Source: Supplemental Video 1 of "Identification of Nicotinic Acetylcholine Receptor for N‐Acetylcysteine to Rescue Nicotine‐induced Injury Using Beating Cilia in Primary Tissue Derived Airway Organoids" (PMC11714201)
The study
The authors grow organoids from human bronchial epithelial cells taken from surgically resected tissue. They use ciliary beating as a readout while testing cigarette smoke, nicotine and the drug N-acetylcysteine.

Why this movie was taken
It is part of the basic description of the organoids, before the exposure experiments; no smoke or drug treatment is mentioned for it. Cells were seeded in 5% Matrigel over a Matrigel coating; the methods say beating cilia protrude from the exterior surface within about four weeks. The movie appears to be label-free bright-field time-lapse, in greyscale with no fluorescent marker. Three panels sit side by side, each showing one organoid, with the authors' category for it printed at the top. Scale bar 25 µm in each panel. No clock is printed, and the frame interval and playback speed of this movie are not stated. About half of the file's 128 frames are repeats. Whether the panels share a donor or recording time is not stated.

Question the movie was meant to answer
Does each organoid as a whole change position or orientation over time, and how do the three compare?

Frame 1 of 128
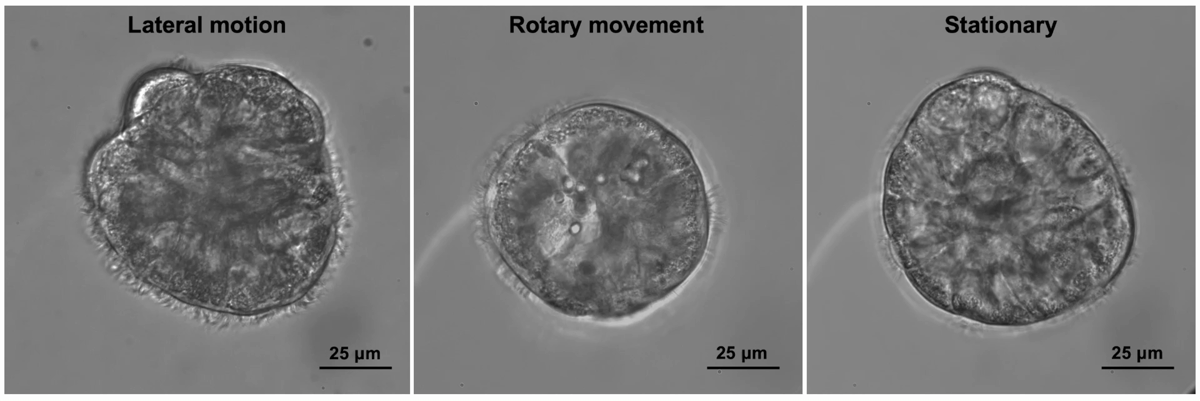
These organoids are small balls of human bronchial epithelium, about 75-90 µm across, with their ciliated surface facing outward. In airway epithelium, basal stem cells give rise to secretory and multiciliated cells; each multiciliated cell carries many motile cilia, whose dynein motors bend the axoneme using ATP. In the airway, the anchored sheet moves mucus. On a free ball, the same strokes push against the medium and can move the tissue itself, as reported for other cilia-out airway organoids in suspension (PMC9089294): aligned beating around the surface should give torque, an uneven distribution net thrust, and opposing strokes or attachment to Matrigel little motion. The movie asks which of these whole-body behaviours each organoid shows.

All three are compact and look intact, with faint radial streaks, probably borders of columnar cells, and a granular band beneath the surface that may be organelle-rich apical cytoplasm. Cilia fringe much of the laterally moving organoid but not its smooth bulge, probably a non-ciliated or swollen cell. The rotary organoid bears separate tufts roughly 6 µm long, and its clear pocket with refractile bodies, perhaps a lumen holding shed material, offers landmarks for rotation. The stationary organoid's fringe is harder to see, though one focal plane cannot establish fewer cilia. Beating and displacement cannot yet be judged; the categories are the authors'.

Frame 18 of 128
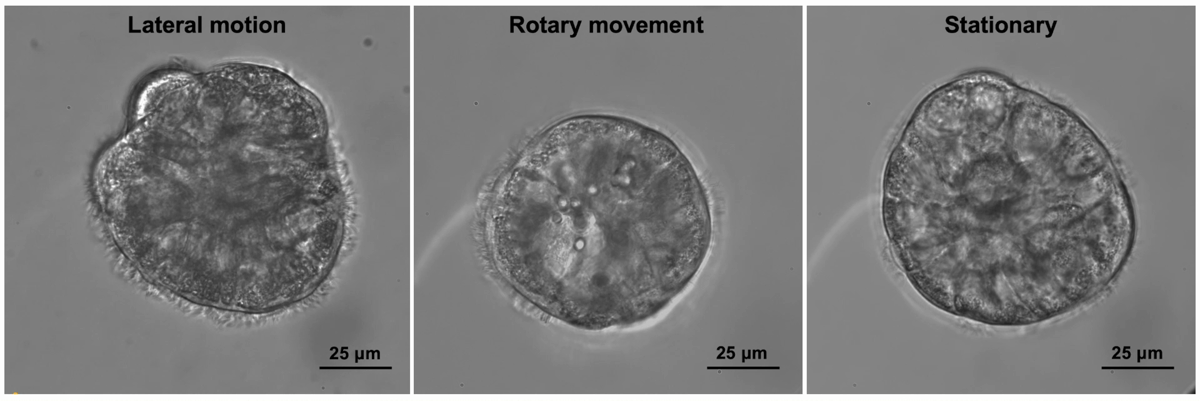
The rotary organoid is now turning as one body. Its refractile bodies and pale pocket sweep about 13° counterclockwise while keeping their spacing, so the epithelium rotates as a rigid whole and the contents are not swirling inside it. The whole ball also travels about 3.5 µm, led by the margin beyond the pocket's dark body, where few or no cilia show in this plane. It therefore experiences net thrust as well as torque, probably because its ciliated patches are unevenly distributed or incompletely aligned. The fringe along its flanks changes from image to image while the bare margin and the interior do not, as beating cilia would.

The laterally moving organoid shifts about 2 µm, away from its bulge-bearing side, and turns about 2°, so translation outweighs rotation. Its fringe is active around the whole outline.

The stationary organoid moves less than half a micrometre and turns no more than 1-2°. Yet its fringe changes along most of its outline about as strongly as the rotary organoid's, so silent cilia are unlikely; opposed strokes or Matrigel anchorage could hold it. Individual strokes are not resolved in any of the three, so beat frequency and stroke direction remain unknown.

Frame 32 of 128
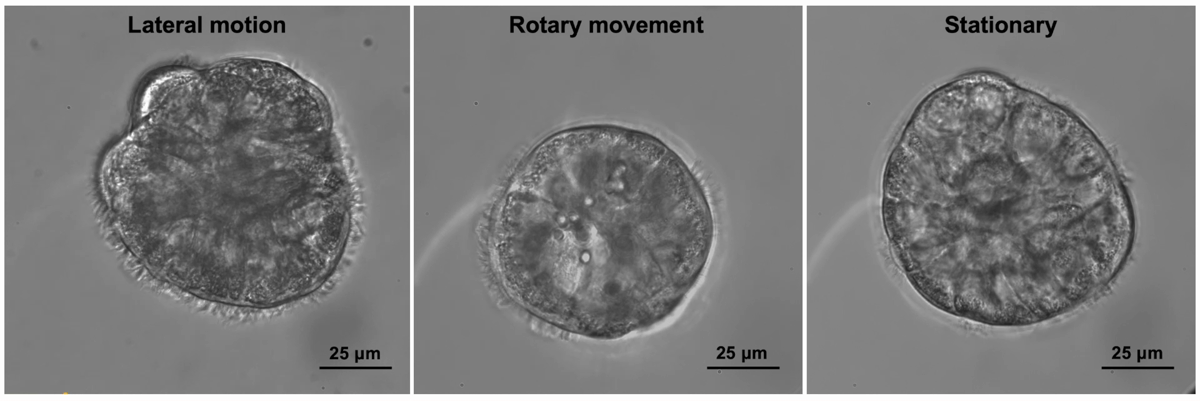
The rotary organoid is still being driven. It turns about another 10° counterclockwise at nearly the same steady pace, and its refractile bodies again hold their spacing. At this scale viscous drag stops a ball almost at once when the force ends, so steady turning implies sustained torque, most likely from its beating tufts, though outside flow is not excluded. It also travels a further 3 µm, and its path bends about 10° counterclockwise, the same sense as the turn and by about as much. The same margin, beyond the dark body, keeps leading, which is what thrust fixed to the body's ciliated patches would produce.

The laterally moving organoid shifts about 2.5 µm with only about 1° of turn. Its path now runs partly sideways to the bulge and away from the densely fringed lower margin, so uneven ciliary thrust is plausible but unproven.

The stationary organoid holds position and orientation while the fringe along most of its edge keeps changing. It is therefore ciliated and probably beating, which makes balanced strokes or Matrigel anchorage more plausible than a lack of active cilia.

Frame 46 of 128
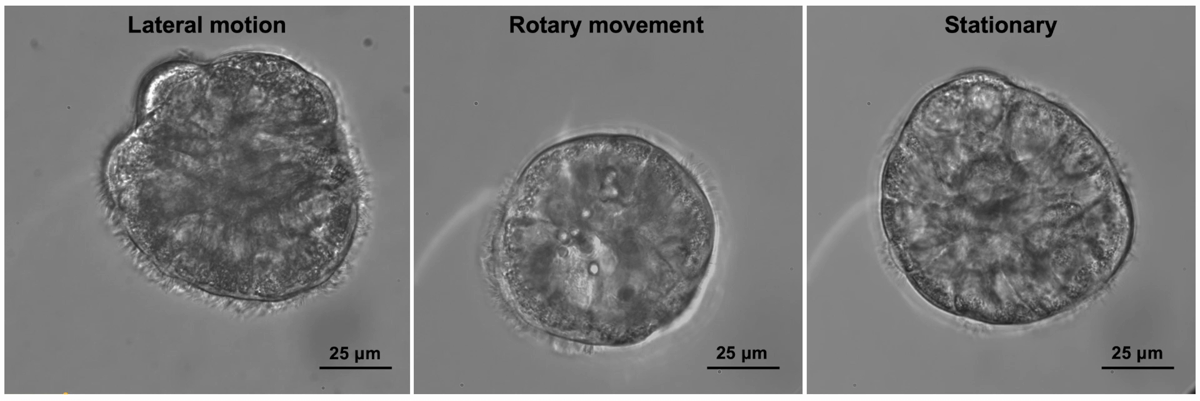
The beating epithelium still seems to drive the rotary organoid in one constant sense. It turns another 10-11° counterclockwise, about 34° since the start, and travels about 3 µm. Its path bends by about another 10°, so the drift swings round with the body and the margin beyond the dark body still leads. Thrust fixed to its ciliated patches explains this directly; sinking, steady outside flow or stage drift would keep one direction. The turn itself fits a lasting excess of strokes in one sense. In airway epithelium, planar cell polarity aligns ciliary strokes between neighbours, but this movie does not show that alignment.

The laterally moving organoid advances about 3 µm, close to its earlier pace, and turns 1-2°, still away from its fringed lower margin. It jitters back and forth by up to about half a micrometre between images, more than the stationary organoid does, as fluctuating ciliary forces might cause. The specks that stay put beside it may lie in the optics, so passive drift is not excluded.

The stationary organoid creeps about half a micrometre and has turned only about 2° in all, while its fringe remains active, so forces on it are nearly balanced or resisted by attachment.

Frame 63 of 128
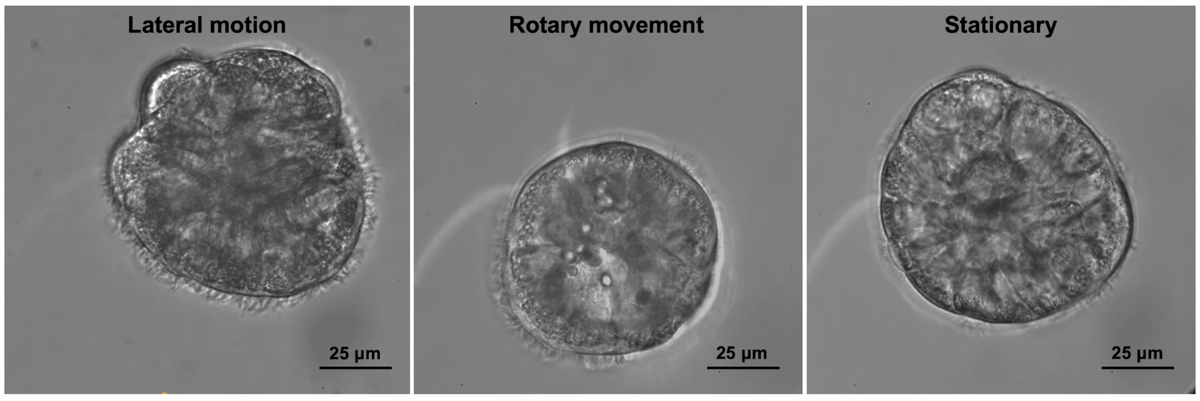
The rotary organoid is still under torque and still turns as a rigid ball in the focal plane. It turns about another 13° counterclockwise, roughly 46° in all. The refractile bodies around the pocket, the body on the opposite side and the radial cell borders keep their mutual distances to within a few tenths of a micrometre, so the tissue neither rolls strongly nor stirs its contents. It travels nearly 4 µm, and its heading swings by another 10° or so with the turn. Relative to its own anatomy it always moves the same way, with the sparsely ciliated margin leading and ciliated flanks on either side. Strokes fixed to the body could push it along such an arc; a passive current would have to rotate in step with it.

The laterally moving organoid advances about 2 µm, still away from its fringed lower margin and turning 1-2°. The step is somewhat smaller than before, but its image-to-image jitter is too large to call this a loss of drive.

The stationary organoid remains within half a micrometre of its place although its fringe stays active, so silent cilia are not needed to explain its stillness; balanced strokes and anchorage remain unseparated.

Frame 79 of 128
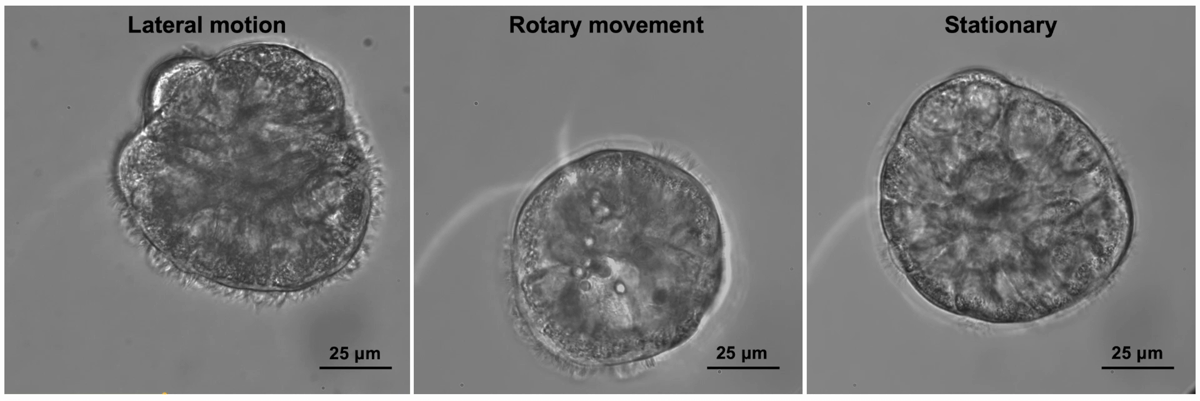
The rotary organoid is still turned by sustained torque as a rigid body in the focal plane. It rotates about another 12° counterclockwise, nearly 60° in all, at a steady pace. The pocket's bright bodies and the body across from them keep their spacing. A ciliary tuft on the upper margin travels round with the interior, so surface and contents turn together, as expected if anchored cilia row the whole epithelium. The organoid also travels about 3.5 µm, on a heading that has turned a further 12°, matching the body's turn.

The laterally moving organoid shifts about 2.5 µm and turns about 2°, in several small steps separated by repeated images. Those repeats account for the pauses, so nothing here shows its cilia stopping and starting.

The stationary organoid moves about 0.3 µm and turns about 1° while its fringe stays active. Its total turn, in the same sense as the others', is still under 4°, too little to tell weak net torque from yielding Matrigel.

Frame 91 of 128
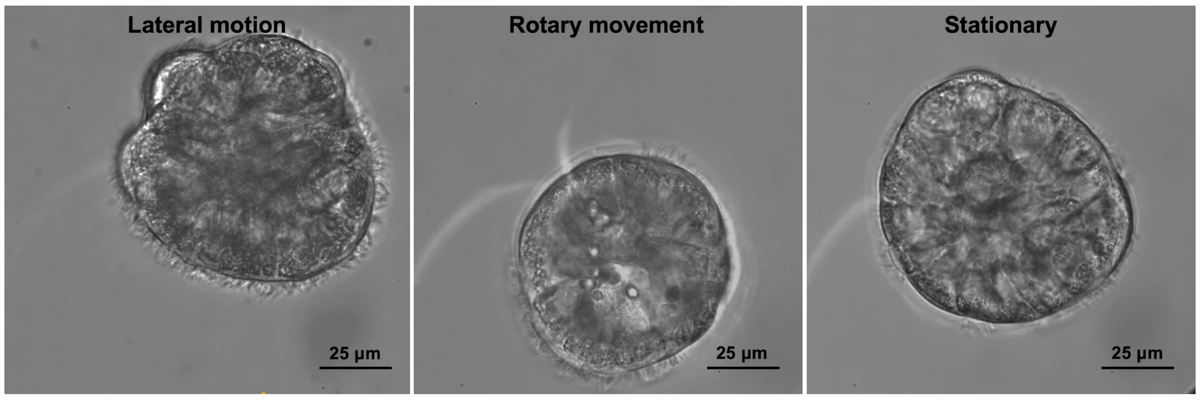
Sustained torque keeps turning the rotary organoid. Its epithelium and the bodies around the pocket rotate together by about another 9-10° counterclockwise, roughly 68° in all, while their spacing stays constant. The tissue is therefore still turning as a rigid ball. Unequal strokes around its patchily ciliated surface remain the likeliest source of torque. It also travels about 3 µm, its heading still swinging with the body.

The laterally moving organoid shifts about 3 µm away from its densely fringed lower margin and turns 1-2°. Repeated images explain its pauses, but not the last step: in a single update at the end it hops about 2 µm, roughly four times its usual step, with hardly any turn. All parts of the body hop together. Release from a Matrigel contact or a burst of thrust could do this, and a jolt of the dish or a cut in the recording is possible too. Its translation may be partly passive.

The stationary organoid shows almost no displacement and turns less than 1°, with its fringe still active.

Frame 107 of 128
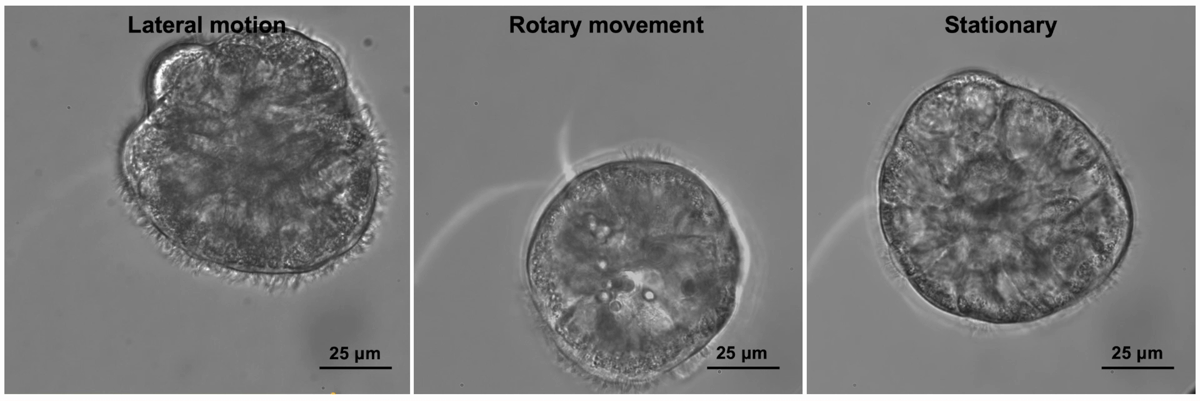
The rotary organoid carries its source of torque with it. It turns another 13° counterclockwise, roughly 80° in all, and its refractile bodies keep their spacing, so the epithelium still moves as one rigid ball. It now lies some 22 µm from its starting place, including about 4 µm added here, without a change in turning pace. Local flow or a single point of Matrigel contact would probably act differently along that path. Body-borne strokes fit better, since multiciliated cells anchored in the epithelium would row it at every position, and the same sparsely ciliated margin is still in front. A tuft on the upper margin and a nearby radial cell border travel round with the interior and stay equally sharp, so the ball is not visibly tilting.

The laterally moving organoid shifts about 2.7 µm, mainly away from its fringed lower margin, turning 1-2°. Most of this is a second sudden hop of nearly 2 µm; between hops it only creeps and jitters.

The stationary organoid moves about 0.2 µm and turns about 1°, bringing its slow counterclockwise turn to about 5° while it stays almost in place. It is therefore not rigidly fixed, although its cilia produce little whole-body motion.

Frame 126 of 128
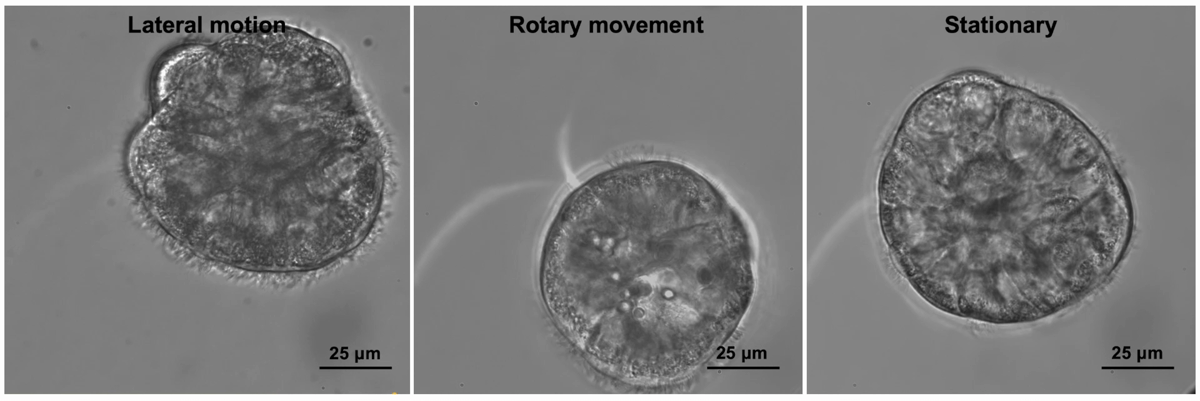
Anchored cilia still row the rotary organoid in one sense, the most economical explanation for a turn that never reverses. It turns another 14-15° counterclockwise, bringing the total to slightly more than a quarter turn. Its refractile bodies and the dark body beside the pocket keep their spacing, so the epithelium and its contents remain one rigid ball, and the upper ciliary tuft travels round with them. The pace is similar, with no sign that torque is fading. It travels another 4-5 µm, now almost at right angles to its first heading, yet still with the margin beyond the dark body in front.

The laterally moving organoid shifts about 1.7 µm and turns about 1°, now mostly sideways with a fringed flank leading and without another hop. A changed heading at nearly constant orientation weakens the idea that the lower fringe alone pushes it, and unlike the rotary organoid's path it gives no sign of thrust fixed to the body. Flow, surface contact or drift remains possible.

The stationary organoid turns less than 1° and hardly shifts while its fringe stays active; balanced strokes and anchorage remain unseparated.

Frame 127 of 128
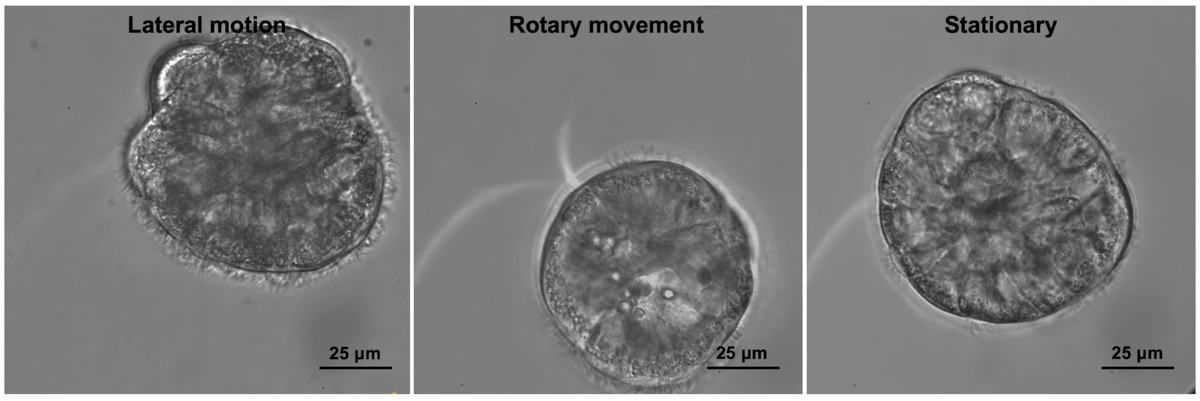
Over this single frame, no organoid moves enough to show a change in its drive. The laterally moving organoid keeps its internal landmarks and orientation, shifting only about 0.1 µm. Its ciliary fringe along the lower left nevertheless changes strongly while the epithelium beneath it stays still. That fits cilia caught at a new point in their stroke, so this is beating without whole-body movement over so short a step, but one pair of frames cannot show a beat cycle.

The rotary organoid shows no turn, but its picture here is a repeat of the one before. At its earlier average pace it would turn less than 1° per frame, so this does not mean that torque has stopped. The total remains slightly more than a quarter turn.

The stationary organoid's picture is also a repeat, so this frame says nothing about its cilia.

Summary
Each organoid is a ball of human bronchial epithelium with cilia facing outward. In known airway biology, dynein-driven strokes of multiciliated cells push the surrounding fluid; on a free ball, unequal strokes can create thrust and torque. Here the fringe of all three changes from image to image while the tissue beneath stays still, so cilia are very probably beating on all of them, although strokes are unresolved and whole-body propulsion by them is inferred.

From frame 1 to 127, the rotary organoid turned steadily counterclockwise by about 96-98°, its internal bodies moving rigidly with the epithelium. Its path curved as it turned, covering about 29 µm and ending 26 µm away. In its own frame the heading stayed within about 10°, always with a sparsely ciliated margin in front.

The laterally moving organoid travelled about 18 µm and turned 12-13° counterclockwise, by slow jittery creep plus two sudden hops of about 2 µm. The stationary organoid moved about 2 µm and turned about 6° in the same sense. Real times and speeds cannot be given because the frame interval is unstated and images are repeated.

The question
The movie clearly answers whether each organoid moves. Frames 1, 32, 79, 107 and 127 show mainly translation in the lateral organoid, slightly more than a quarter turn plus translation in the rotary one, and very little of either in the stationary one. The categories are matters of degree: all three turn counterclockwise, and "rotary" names a combined motion, not turning in place.

The mechanism is only partly answered. A heading that turns with the body points to forces carried by the rotary organoid and excludes steady drift. Passive drift remains possible for the lateral organoid, whose heading does not follow its orientation. Active fringe on the stationary organoid makes silent cilia unlikely, but does not separate balanced strokes from Matrigel anchorage. One organoid per category gives no frequencies, and speeds cannot be compared.

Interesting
1. The rotary organoid's path bends by about 75° between the first and last intervals while its body turns about 80°. It thus swims along an arc of roughly 17 µm radius, as constant thrust and torque fixed to its ciliated patches would require. Its cilia are patchy with a bare margin, whereas the lateral organoid is ciliated almost all round; among other human airway spheroids, circling ones had more polarised cilia and straight movers more widespread cilia (PMC10811512). High confidence in the arc, moderate in the cause. Track centre and angle beside passive beads, and repeat after a dynein inhibitor.

2. The rotary organoid's refractile bodies turn with its epithelium without swirling; distances between them change by less than 1 µm. They may be inside cells or held in viscous material, rather than stirred by inward-facing cilia. High confidence in the rigid turning, low in the cause. Image membranes, mucins and acetylated tubulin in three dimensions.

3. The stationary organoid's fringe is active along about four fifths of its outline and about as strongly as the rotary organoid's. In the authors' Supplemental Video 11, such flicker surrounds untreated organoids but disappears after 1 h in 10 mM adiphenine, so it reports ciliary beating. Stillness of the whole body therefore does not mean silent cilia, which matters if whole-body motion is used as a ciliary readout. Other small spheroids uniformly covered with cilia also failed to travel (PMC10811512), which favours opposed strokes. High confidence in the active fringe, low in what holds the body still. Combine high-speed imaging and bead flow with gentle release from Matrigel, then map basal-body orientation.

